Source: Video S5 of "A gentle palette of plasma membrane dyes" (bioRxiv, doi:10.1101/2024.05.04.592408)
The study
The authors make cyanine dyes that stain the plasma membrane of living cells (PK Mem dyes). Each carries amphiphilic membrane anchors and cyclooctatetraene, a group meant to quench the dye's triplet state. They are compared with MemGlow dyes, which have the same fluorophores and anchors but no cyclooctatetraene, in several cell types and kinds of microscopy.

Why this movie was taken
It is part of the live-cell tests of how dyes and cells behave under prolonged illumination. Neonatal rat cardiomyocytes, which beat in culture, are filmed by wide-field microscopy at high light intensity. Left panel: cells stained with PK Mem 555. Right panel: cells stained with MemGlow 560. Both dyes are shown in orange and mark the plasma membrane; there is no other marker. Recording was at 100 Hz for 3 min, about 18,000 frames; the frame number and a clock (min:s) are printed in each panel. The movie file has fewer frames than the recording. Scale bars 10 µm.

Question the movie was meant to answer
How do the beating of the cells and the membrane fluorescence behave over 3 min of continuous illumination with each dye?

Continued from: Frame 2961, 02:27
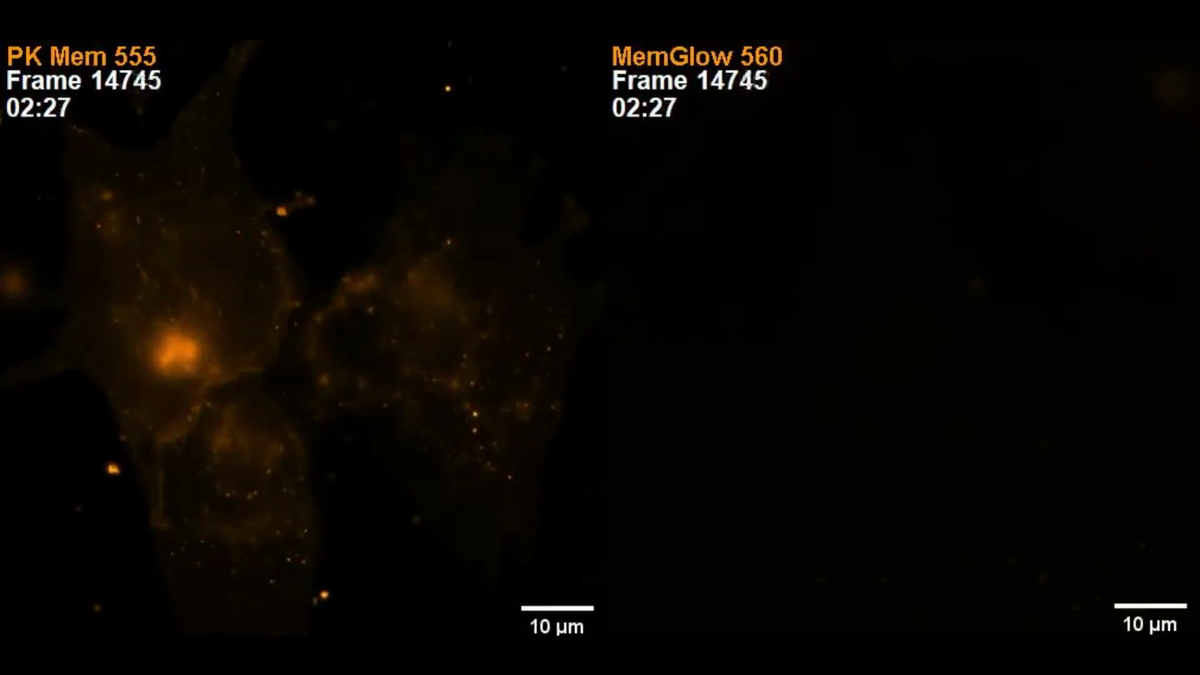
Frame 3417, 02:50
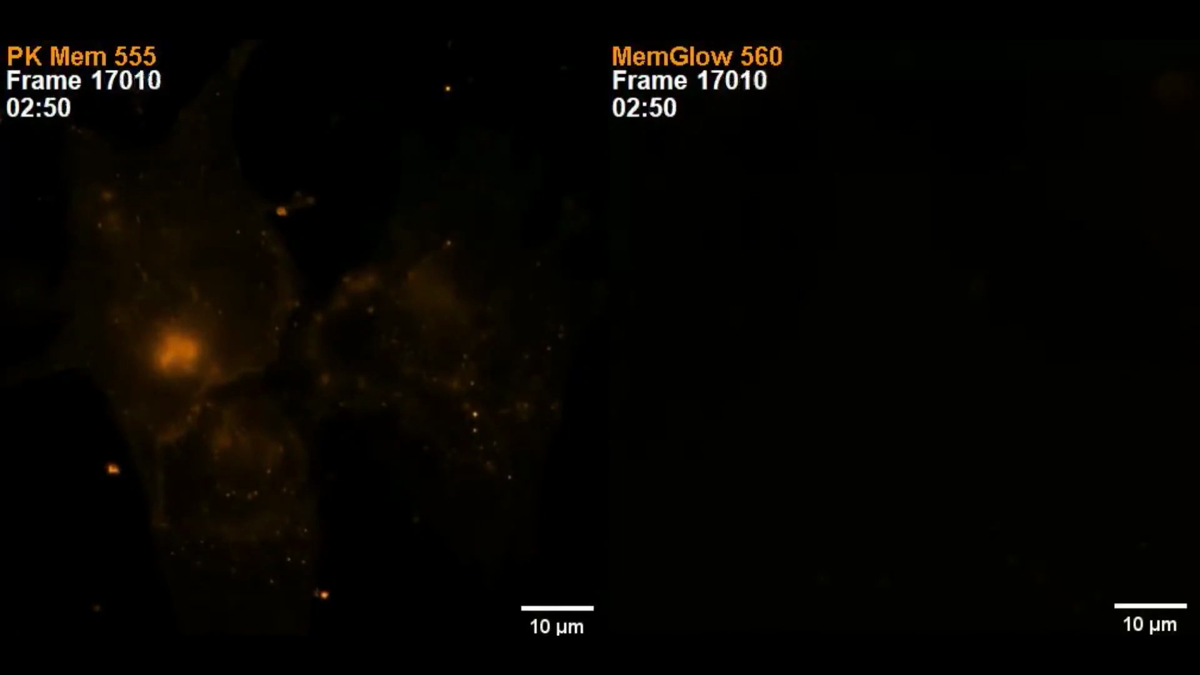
The PK Mem cells stay arrested and slightly contracted, now for well over a minute. The right-hand cell's inner fold and puncta, the left-hand cells' shared border and the perinuclear mass keep their places at samples a third of a second apart, and the inward shift of the puncta is neither reversed nor visibly deepened. Membrane staining has therefore outlasted contraction here, so slower bleaching does not by itself show that excitability or calcium handling was protected. The lasting stillness and lack of relaxation make a brief pause less likely, though without dark or unstained cells light damage stays a probable cause, not a proven one. The short streaks and puncta near the perinuclear mass also stay put. Motor-driven endosomes would often shift over 20 seconds, so many of these are probably surface folds or tethered vesicles.

PK Mem 555 continues to bleach gradually, leaving the lamellae barely traceable, but the remaining borders show no blebs. The floating particle drifts and blurs out of view. The MemGlow cells still give no readable membrane signal, so how long beating lasts with the two dyes cannot be compared.

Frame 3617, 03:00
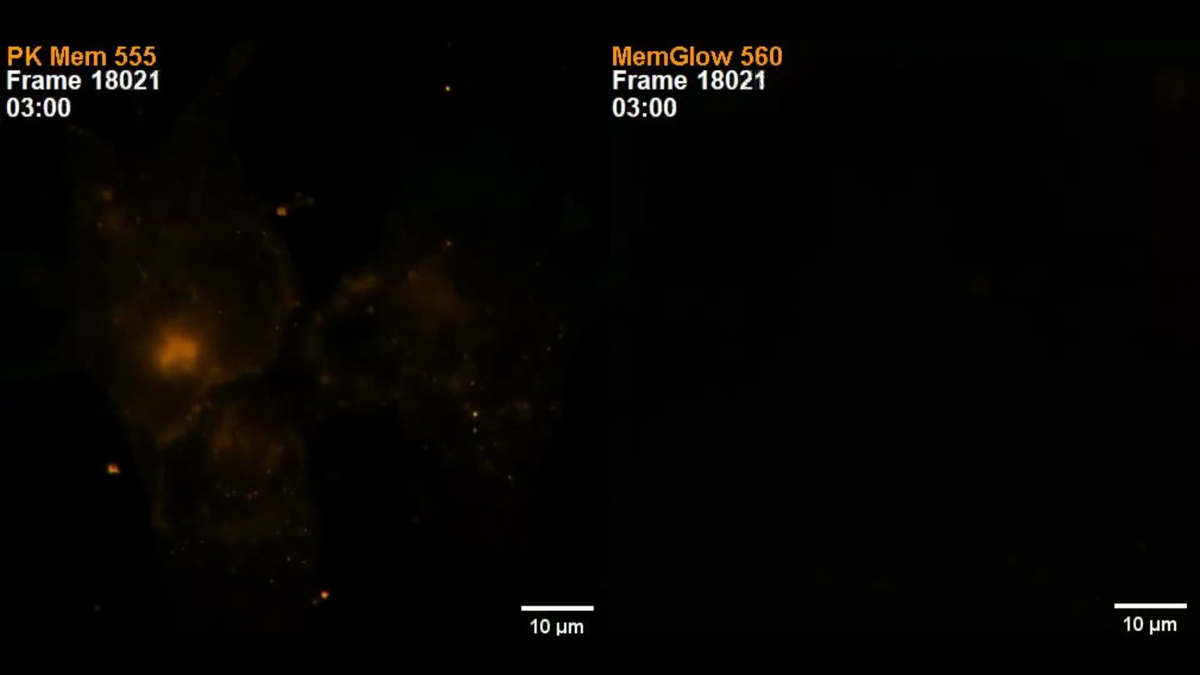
The PK Mem cells end the three minutes spread and anchored at their edges but arrested, with interiors still drawn in by up to a micron. The right-hand cell's inner fold and puncta, the left-hand cells' shared border and the perinuclear mass do not move, and no beat returns. Continuous borders and the absence of blebs argue against gross membrane rupture. The persistent inward shift instead fits a mild, sustained contracture, in which calcium stays high or ATP is too low for myosin to let go. Light acting through the dye could have done this, but the movie contains no cell that tests it.

PK Mem 555 dims further, yet enough working fluorophores remain to trace borders and probable internal membranes, consistent with triplet quenching slowing bleaching. The MemGlow-stained membrane, unreadable since about 01:40, shows no recovery, so fresh dye is not visibly replacing what was lost. The movie therefore supports longer-lasting PK Mem signal; it does not show that beating was better protected.

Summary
In heart muscle cells, depolarisation of the plasma membrane opens calcium channels. Calcium then makes myofibrils shorten against fixed adhesions, and its removal lets the cell recoil. The PK Mem cells do this continuously for about a minute and a half: the right-hand cell's inner margin swings 1–2 µm while its outer edge holds, and its neighbours move with it at first. From about 00:40 the interiors relax less fully and creep inward. From about 00:55 the beats shrink without becoming rare. The right-hand cell stops at about 01:32, and faint twitches of the left-hand cells die out by about 01:45. The interior is then held about 1 µm shorter over 25 µm, without blebs or loss of the spread outline. This fits a mild sustained contracture.

Both membranes lost fluorophores, most likely by photobleaching. The MemGlow triangle lost half its signal in roughly 12 seconds, was a ghost by 00:56 and was essentially gone by 01:41. PK Mem 555 took about 55 seconds to lose half; by 03:00 its lamellae were nearly lost, but the perinuclear mass, some borders and puncta remained. Slower bleaching fits triplet quenching by cyclooctatetraene.

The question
For fluorescence the answer is clear in these fields: PK Mem 555 lasts about four times longer (compare 00:21, 01:18 and 02:04). Unknown starting dye loads and display scaling limit the exact figure.

For beating the answer is partial. With PK Mem 555, beating is strong to about 00:55, weakens, and ends near 01:32–01:45, with no return by 03:00. The true rate is uncertain because fast beats can look slow at a third of a second per sample, but just before the stop it was at least about one per second. The MemGlow cell beats weakly, by a few tenths of a micron, until at least 00:25; then it is too dim to follow. Which dye protects beating is therefore not shown.

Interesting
1. The PK Mem cells fail by weaker beats and shortened rest, not by a slowing rhythm, and the stain outlasts the beat. Pacemaking may survive longer than calcium removal or ATP supply. Adult rat heart cells overlit with mitochondrial dyes contract irreversibly, later with cyclooctatetraene dyes, and often while still bright (PMC8161535). The contracture is fairly likely, its cause unknown. Image calcium and voltage together, and compare with unstained cells under the same light and stained cells under dim light.

2. The MemGlow cell's perinuclear ring stands out as the lamella fades (00:21–00:56). Internalised dye may bleach more slowly, or autofluorescence, or simply thicker stained material, may show through. I am moderately sure of the ring, unsure of its origin. Co-label endosomes, block uptake in the cold, and image unstained cells.

3. The PK Mem cells first move together, then swing out of step after about 00:45. Light may weaken the gap junctions that couple them, or each cell may change its own pace as it fails. The loss of step is fairly clear, the reason a guess. Analyse all 100 Hz frames for each cell's true rate, and test dye transfer between the cells before and after illumination.

